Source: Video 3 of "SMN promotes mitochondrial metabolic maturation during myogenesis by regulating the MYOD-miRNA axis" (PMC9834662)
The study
The authors study what the SMN protein, deficient in spinal muscular atrophy (SMA), does in skeletal muscle differentiation, using C2C12 cells, human iPSCs and muscle stem cells (MuSCs) from neonatal Δ7-SMA mice (Smn knockout carrying human SMN2 and SMNΔ7). They also test adding the microRNAs miR-1 and miR-206.

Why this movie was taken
It is the Δ7-SMA condition without added microRNAs, in a set with wild-type and microRNA-treated Δ7-SMA cultures. MuSCs from the tibialis anterior muscle were grown to confluence and switched to 2% horse serum to form myotubes. Movies were taken during continuous square-wave electric stimulation (25 V) with a Sony SI8000 motion imaging system. Single greyscale panel, apparently unstained transmitted light; no colour marker. The corner label appears to read ROI 0. A separate movie shows the motion analysis. Whether these cells carried the empty control vector is not stated in the caption. Frame interval and scale are not given.

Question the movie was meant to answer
Do myotubes in this culture move under electrical stimulation, and if so where, how much and how fast?

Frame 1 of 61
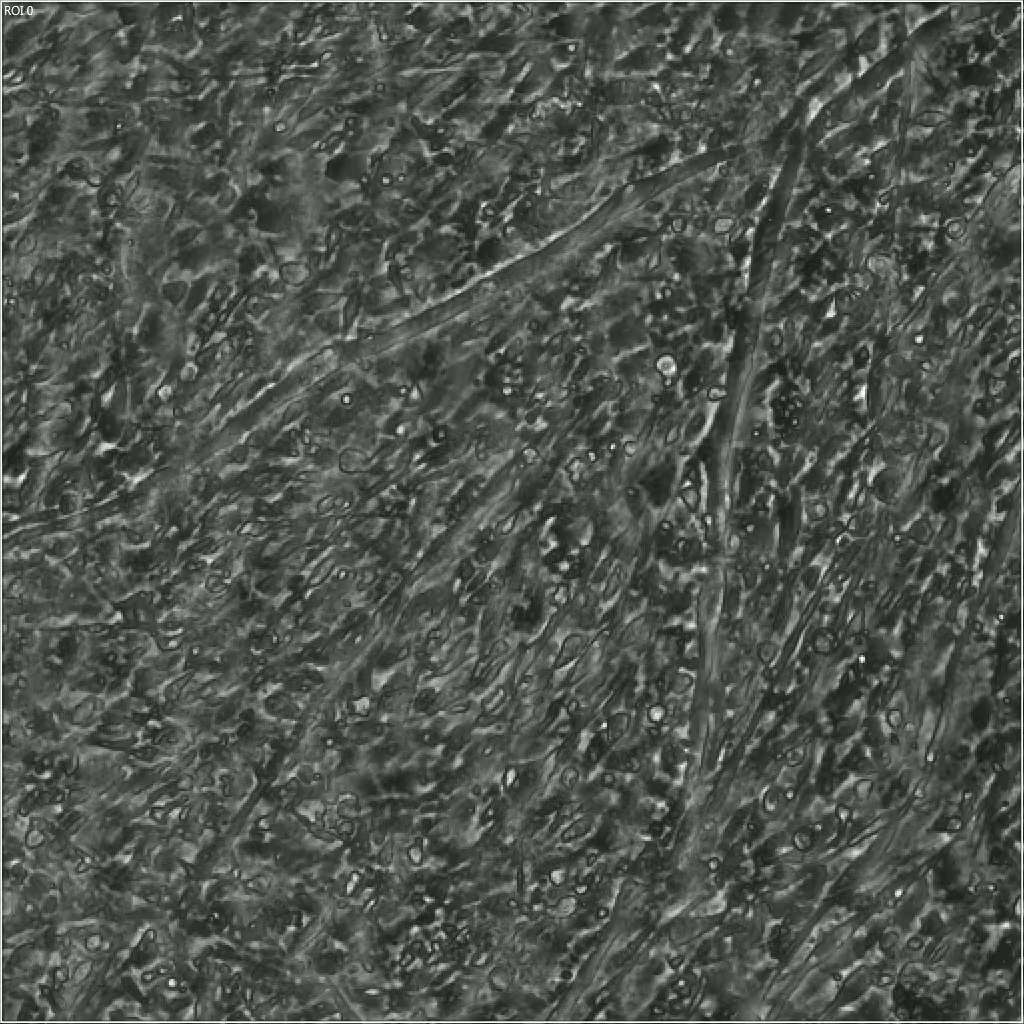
These Δ7-SMA muscle stem cells have been driven to confluence and starved of growth factors, and some have fused into multinucleated myotubes. A few long, smooth-edged myotubes cross the field, two of them converging toward one end and others running fainter and roughly parallel. They lie in a crowded layer of short, spindle-shaped or irregular cells, probably unfused myoblasts and other mononucleated cells, dotted with rounded, refractile bodies that may be dying cells or debris. Fusion therefore works at least in part with little SMN, though one field without its wild-type counterpart cannot show whether it is reduced.

In a mature myotube, a field pulse depolarises the membrane, voltage sensors (Cav1.1) open ryanodine receptors, calcium leaves the sarcoplasmic reticulum, and sarcomeres shorten until SERCA pumps the calcium back. Pacing tests this whole chain, along with the energy supply behind it; a still myotube could have failed at any link, or be held by its attachments. Unfused neighbours lack organised sarcomeres and should move only if pulled.

No cross-striations are resolved at this magnification, so sarcomere assembly cannot be judged. A single frame also cannot tell rest from contraction; this one serves as the reference position for any later shortening.

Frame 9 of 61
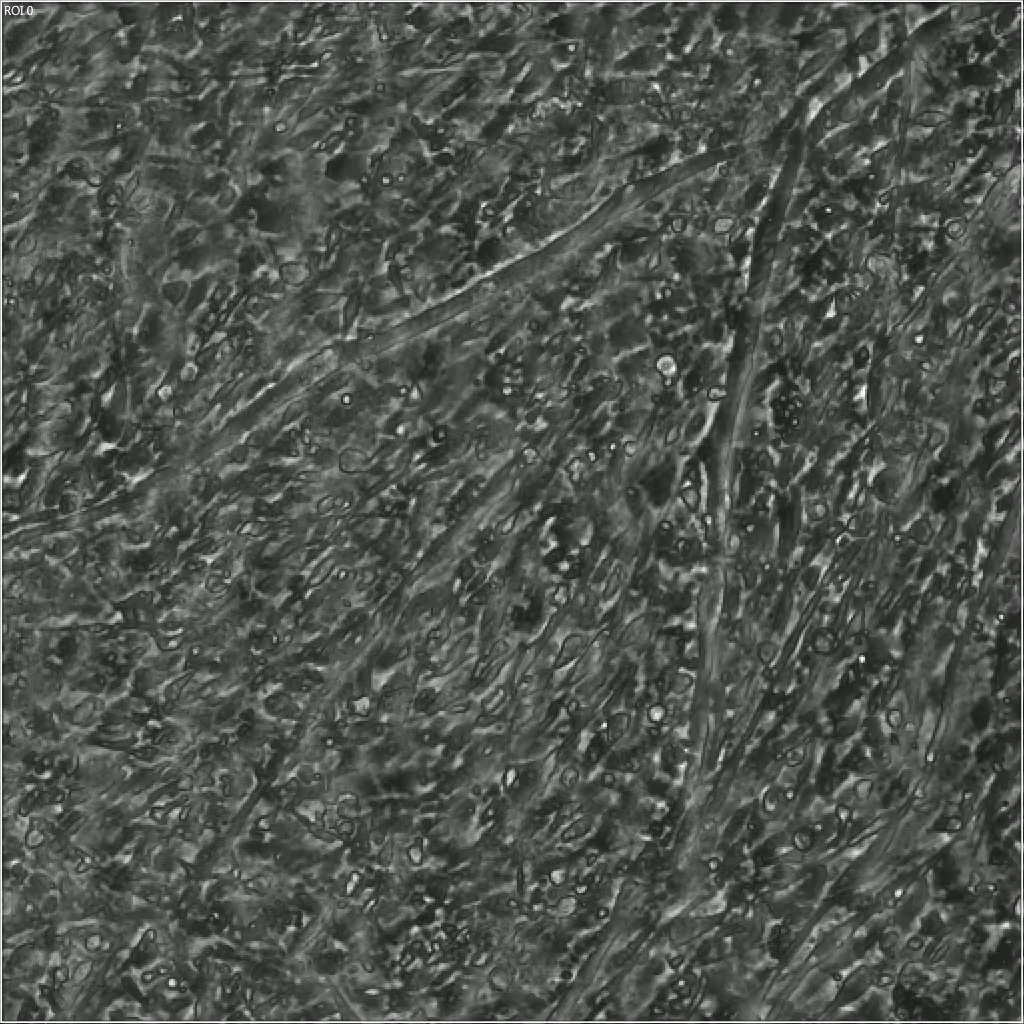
One stretch of one myotube contracts while the rest stay still. Where the shallower converging tube thins far from the other tube, it bows sideways until about frame 6, by only a few per cent of its own width, and by frame 9 has eased roughly halfway back. The steeper tube and the mononucleated layer show no resolvable movement, though the video compression holds most of these first frames almost unchanged and could hide small shifts.

Shift and partial return fit a weak twitch: calcium release lets some sarcomeres shorten, then SERCA lowers calcium again and the tube's elastic attachments draw it back. Sideways bowing is what a curved, anchored tube would do when tension rises along it. That only this stretch moves probably means contractile maturity varies along the tube, or that its attachments are looser here.

One movement cannot yet be matched to a pulse, because the pulse timing is not given, and nothing here ties its small size to low SMN.

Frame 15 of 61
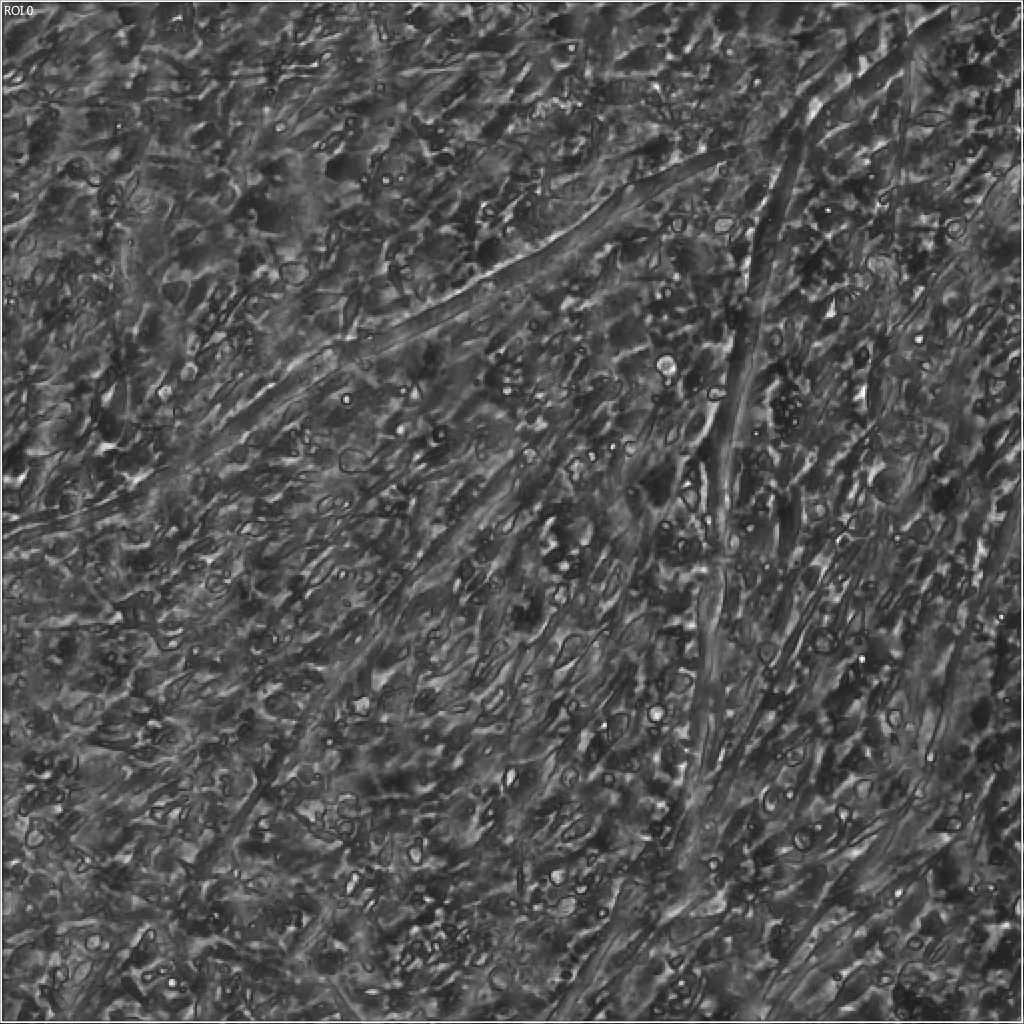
The shallower tube finishes relaxing. Between frames 9 and 15 its far stretch eases back almost to its starting position, so the movement was a transient contraction rather than a lasting change of shape. The upper part of the shallower tube and parts of the steeper one also drift slightly, possibly the tail of a relaxation whose onset the compressed opening frames did not record.

The full return argues against a contracture, in which calcium left in the cytosol would hold the sarcomeres short, so at least in this stretch the calcium probably falls far enough after each release for the tube to let go. In the granular cell or debris beside the steeper tube's narrow stretch, small particles also begin to jitter. This has no clear direction and is probably local jostling of loose material rather than a tug from the tube.

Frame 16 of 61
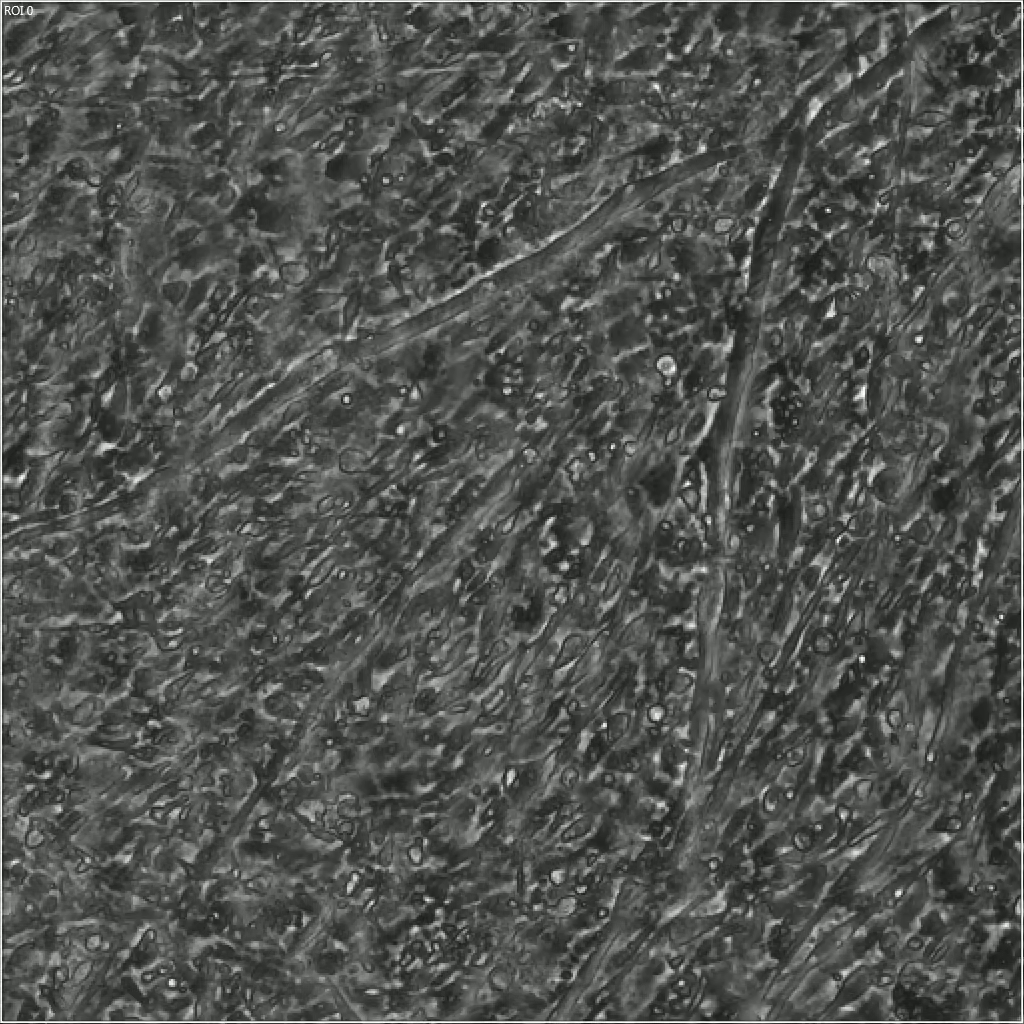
The myotubes are at rest from frame 15 to frame 16. The shallower tube, whose far stretch has just relaxed, keeps its position, and the steeper tube holds its edges, width and course. The rounded cells beside them are not pulled.

This is a quiet interval after a contraction, so it does not show that the tubes cannot respond. In a paced twitch the sarcomeres are slack for most of the cycle once SERCA has returned calcium to the store, and a still step is expected there. It adds no evidence about a contractile defect in these low-SMN cells.

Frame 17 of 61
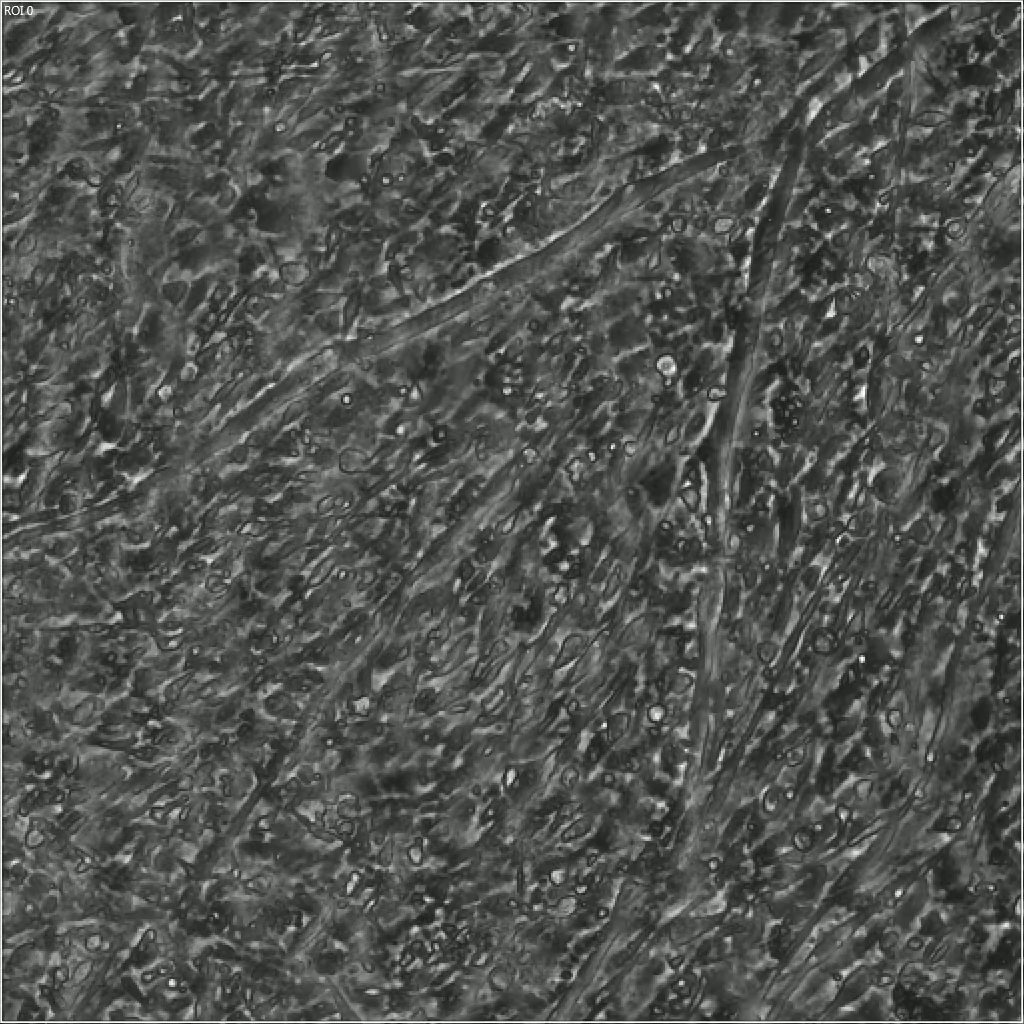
A second contraction probably begins between frames 16 and 17. The middle and upper stretches of the shallower tube and parts of the steeper tube shift very slightly together, by less than a hundredth of the tubes' visible length and at the edge of what can be resolved, while the far stretch of the shallower tube has not yet moved.

Two separate tubes starting to move together suggests a shared trigger such as a field pulse, since independent spontaneous twitches would rarely coincide, although cells joined at the converging end could also pull on each other. The exact order of onset cannot be trusted, because compression smears small movements over several frames. The shift is still too small to tell active shortening from passive pull.

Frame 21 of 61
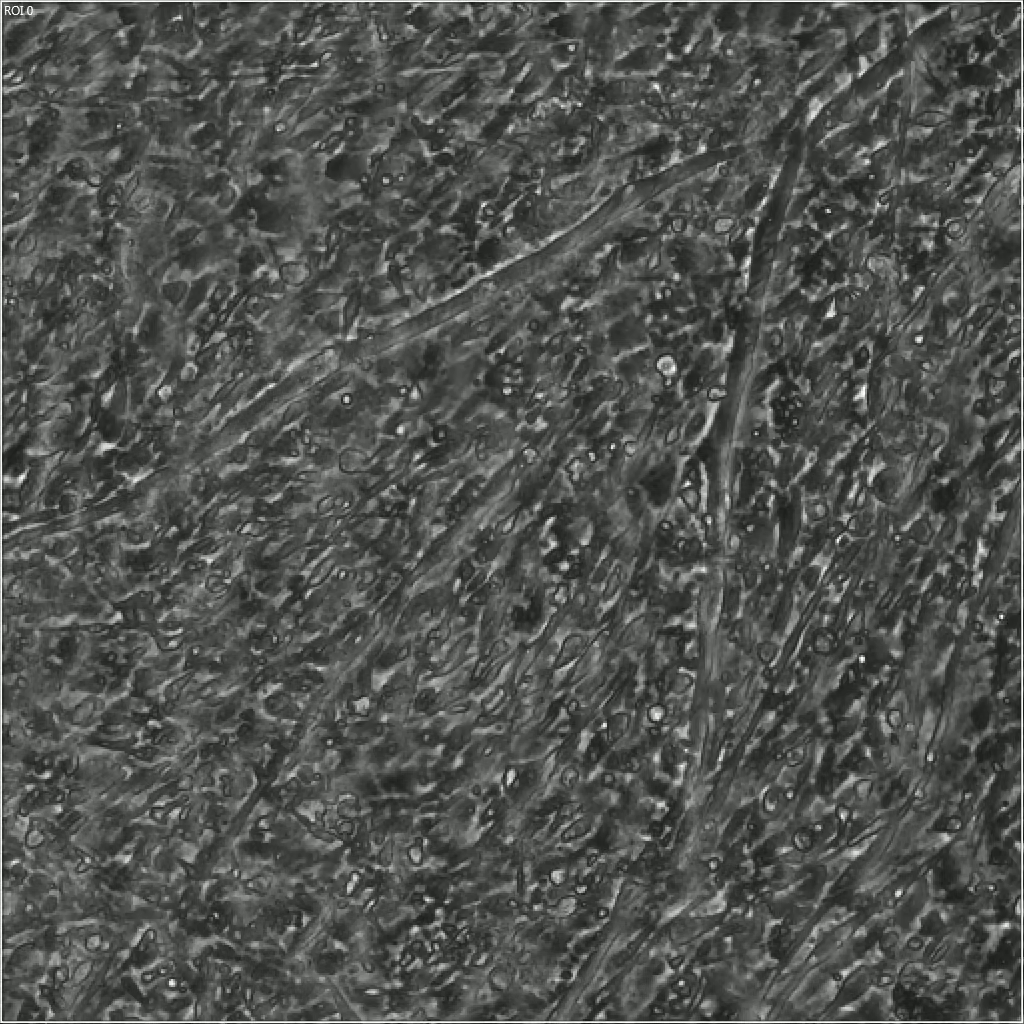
Both large myotubes contract between frames 17 and 21. The middle and far stretches of the shallower tube bow in different directions, as expected if tension straightens different bends, the far stretch moving abruptly between frames 19 and 21. Parts of the steeper tube shift with them: its top near the converging end most, the stretch beside the narrowing less, and its lower part least. Movement stays within a few per cent of a tube's width, and most of the mononucleated layer is not dragged.

This is the second contraction of the shallower tube's far stretch, about 15 frames after the first peak. Its recurrence, now shared by two tubes at different angles, fits excitation by the pacing field. At least these stretches can therefore run the whole chain from depolarisation through calcium release to shortening. The small excursion could reflect few aligned sarcomeres, little released calcium or firm anchorage, and does not by itself show an effect of low SMN.

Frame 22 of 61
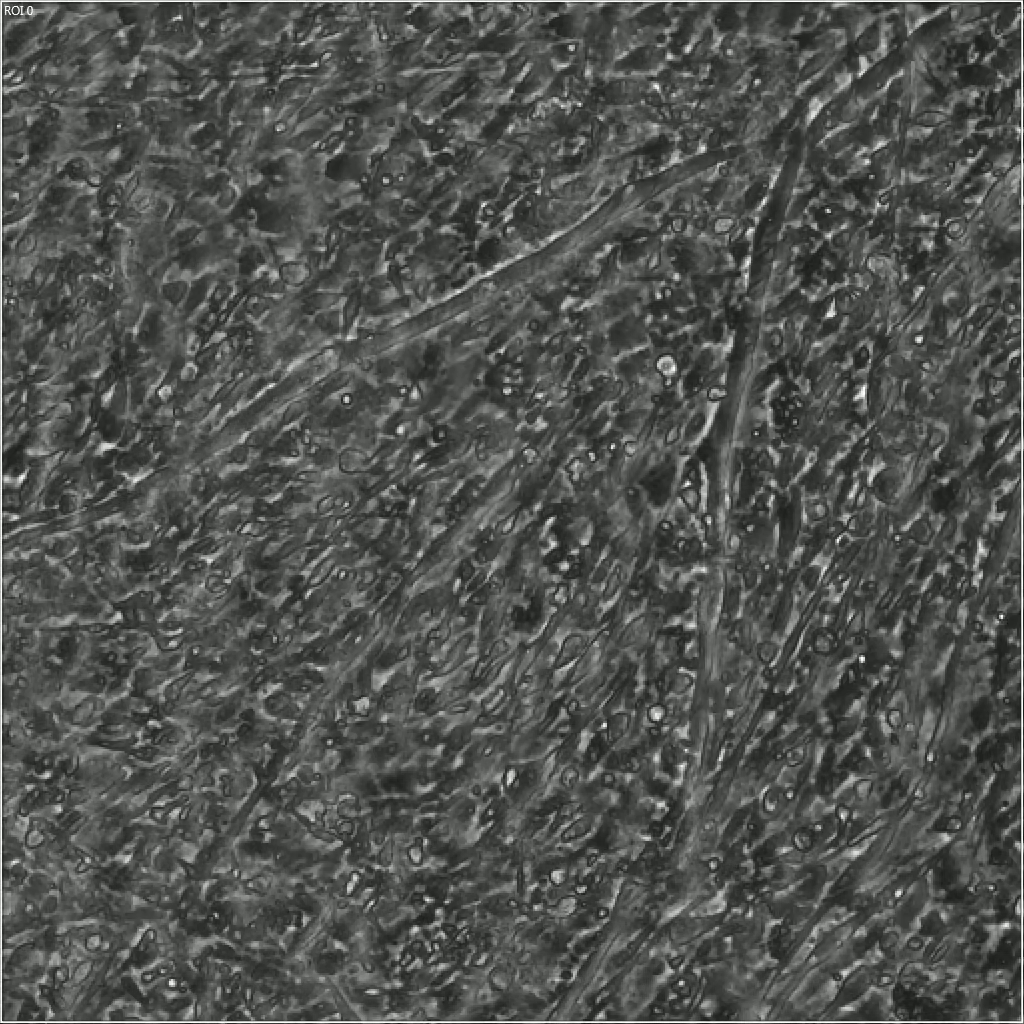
The myotubes begin to relax from frame 21 to frame 22. The middle stretch of the shallower tube recoils by about a quarter of its excursion, and the steeper tube beside its narrow stretch moves back too, while the far stretch of the shallower tube has barely started to return.

Stretches of one tube therefore need not relax together. Calcium may be cleared at different rates along the tube, or a stretch pulled passively may recoil as soon as its neighbour slackens. The mononucleated cells between the tubes are not visibly strained, so the force reaching them is small. They have not visibly crawled either. Myoblasts in other cultures typically migrate over minutes to hours, so the recording so far is probably short, although a confluent layer would also restrict crawling.

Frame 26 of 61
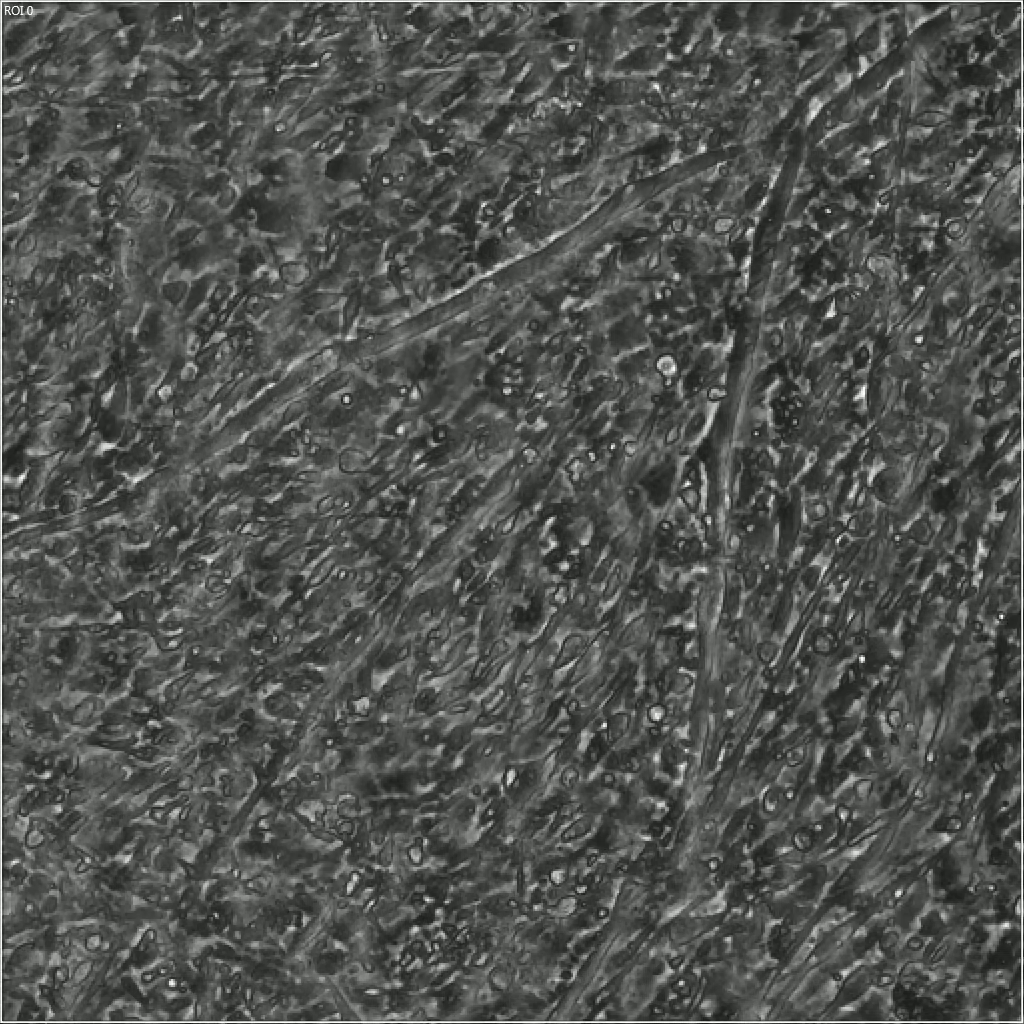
The myotubes continue to relax between frames 22 and 26. The middle stretch of the shallower tube returns past its earlier resting line, the top of the steeper tube eases back, and the far stretch of the shallower tube has recovered only part of its excursion.

The rise took a few frames and the return is taking longer, as expected of a twitch: calcium release is fast, whereas reuptake by SERCA and elastic recoil are slower. The tubes also remain attached along the same courses, without peeling or retracting. In other cultures, strongly contracting myotubes can tear loose from the dish, so intact attachment fits the weak force seen here, or good anchorage. Whether this relaxation is abnormally slow cannot be judged without a wild-type tube of the same size.

